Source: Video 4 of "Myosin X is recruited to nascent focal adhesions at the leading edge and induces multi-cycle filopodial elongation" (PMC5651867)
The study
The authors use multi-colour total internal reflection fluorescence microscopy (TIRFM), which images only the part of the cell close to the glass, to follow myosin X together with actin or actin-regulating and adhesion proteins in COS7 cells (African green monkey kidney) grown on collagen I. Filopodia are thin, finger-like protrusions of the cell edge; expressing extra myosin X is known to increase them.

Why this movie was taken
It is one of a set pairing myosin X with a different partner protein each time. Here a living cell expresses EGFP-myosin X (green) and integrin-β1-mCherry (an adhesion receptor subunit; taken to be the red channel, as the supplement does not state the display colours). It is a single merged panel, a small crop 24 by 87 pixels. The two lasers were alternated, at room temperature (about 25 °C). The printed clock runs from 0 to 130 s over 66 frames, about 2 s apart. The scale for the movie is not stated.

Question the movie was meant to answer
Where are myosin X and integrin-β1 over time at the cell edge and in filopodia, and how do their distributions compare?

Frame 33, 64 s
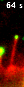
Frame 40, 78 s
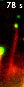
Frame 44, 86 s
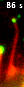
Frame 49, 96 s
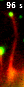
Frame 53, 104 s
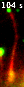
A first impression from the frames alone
Receptor first, motor later at the root: the initiation order repeats behind the filopodium, but no second filopodium is seen. Seen: integrin-β1 forms a root patch by about 62 s with little myosin X. Myosin X then rises inside it, steeply after about 84 s, and forms a dense core by 100-112 s with a faint line up the lower shaft around 104 s. This repeats the order at initiation (receptor patch 8-18 s, bright motor cluster 24-30 s), only more slowly and without a visible new protrusion. Known: the myosin X FERM domain can bind β-integrin tails, and the motor moves toward barbed ends. Inference: a receptor-rich adhesion could recruit motors and load the existing bundle with a second supply. The root would then be a site of motor recruitment as well as the base of the shaft. Thicker cytoplasm or closer contact with the glass could raise both signals, but would not easily explain the motor rising more than 20 s after the receptor.

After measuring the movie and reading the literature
Motor protein gathers late at one filopodium's root
In one filopodium in one cell, adhesion receptor and then, roughly 5 to 11 seconds later, motor protein became concentrated at the root after the filopodium had grown out, but the reported delay of more than 20 seconds compares two different receptor waves and the cause is untested.

All of this rests on one filopodium in one cell, seen through clipped display values. No test of cause could be run: there is no volume marker, no mutant, and no second integrin movie.

What is seen: as the filopodium nears full length, myosin X, faint at its root at 56-80 s, concentrates into a narrow core that peaks at 100-108 s and fades by 128 s. Green rises from 11 to about 150 while the nearby cell body stays flat, so the core is local and real. A weak green line appears on the lower shaft and is not bleed-through.

The order is right in part. Integrin at the root comes in two waves, at 60 s and, larger, from 82-84 s. The claimed delay of over 20 s sets the start of the first receptor wave against the steep motor rise that goes with the second. Within the second wave the motor midpoint trails by 5.4 s for the whole root, and by 6.0-10.8 s where red is little or never clipped. I had suspected clipping, and that test went against me: matching it nearly removes the lag in the whole root but leaves 5-7 s lower down. On the other side, green first leaves baseline with red, or before it in the lower root, and whole-root cross-correlation peaks at one frame. A short receptor lead is therefore supported; recruitment of motor by receptor is not shown.

Beside the root, the right cell edge retreats by roughly 0.9 micron, in both colours, while the core narrows and slides inward and the tip then stalls and retracts. My best guess is consolidation of an embedded bundle and adhesion as the edge retreats. But the second receptor wave starts before most of that retreat, the left edge cannot be measured reliably, and in movie 5 an edge retreats without a core. Thickness is also open: body pixels of equal red carry as much green as the root. Hence 40%, against 25% each for recruitment and thickness.

No other movie shows a comparable core (0 of 5). The Arp2/3 movie has a weaker rise beside the root in which the motor does not lag.

The paper's claim is integrin first, then myosin X, at initiation. Its Fig. 2G shows this late root and Fig. 2H plots late integrin there, but the myosin X curve is then the tip and the text is silent. Integrin base adhesions that mature with edge cycles are known. What remains new is the late timing of motor at one root.

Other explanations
1) Integrin-rich adhesion recruits myosin X (first reader), about 25%. For: motor midpoint lags by 5-11 s in wave 2, including unclipped pixels; FERM-integrin binding is known. Against: one event; green first leaves baseline with or before red; the paper notes low FERM-integrin affinity and offers actin as an alternative recruiter; order alone does not show recruitment.
2) Thicker cytoplasm or closer glass contact, about 25%. For: in the nearby cell body, pixels of equal red carry as much or more green (red 140-160: 61 vs root 58; red 180-200: 112 vs 71), and membrane first, volume later would mimic the order. Against: narrow core whose smoothed green peak (173) exceeds the body (about 121), with a green line up the shaft. Not excluded.
3) Display artefact, below 10% for the order: clipping shortens the whole-root lag on matching, but a 6-11 s lag remains where red is not clipped. It cannot make the core.
4) Resupply of the tip: tip green rises from 3,834-4,535 (92-100 s) to 5,463-6,262 (108-128 s), partly clipped and under the clock, but upper-shaft green stays near zero: transport not shown.
5) Bleed-through: rejected for the shaft.

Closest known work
NEAREST: PMC5651867 (opened, source): same cell, same receptor-then-motor order at initiation; the late core is visible in Fig. 2G. Left as new: only the timing of late myosin X at the root, in one filopodium.
PMC4167701 (opened passages): beta3-integrin shaft and base adhesions mature with edge advance/retraction cycles; same receptor build-up at the base, no myosin X in the passages read.
PMC6689027 (opened passages): in COS-7 and HeLa cells myosin IIA filaments sit at bases of myosin X-induced filopodia; different motor.
PMC8456781 (opened passages): myosin X FERM binds integrin tails and aids activation, not transport, at tips; root timing not covered there.
PMC11527427 (opened passages): Myo10 keeps accumulating in tip puncta during growth, stops on retraction, and a switch at the base is proposed; no root core in the passages read.
PMC6345628: abstract only, not opened.

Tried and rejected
Whole-field focus or gain change. Red-to-green bleed-through in the shaft. A >20 s lag within a single wave. My own first idea that clipping accounts for the lag: fails in unclipped pixels. My first claim that the edge retreats on both sides: only the right side survives a relative threshold. A dense root core as a general feature: 0 of 5. Green sigmoid at initiation hit its bounds and is not used. The kymograph ridge before about 60 s and the automatic tip finder at 104-116 s jumped to other structures and were not used. Edge of movie 6 not measured. Literature: 6 searches, open PubMed Central only.

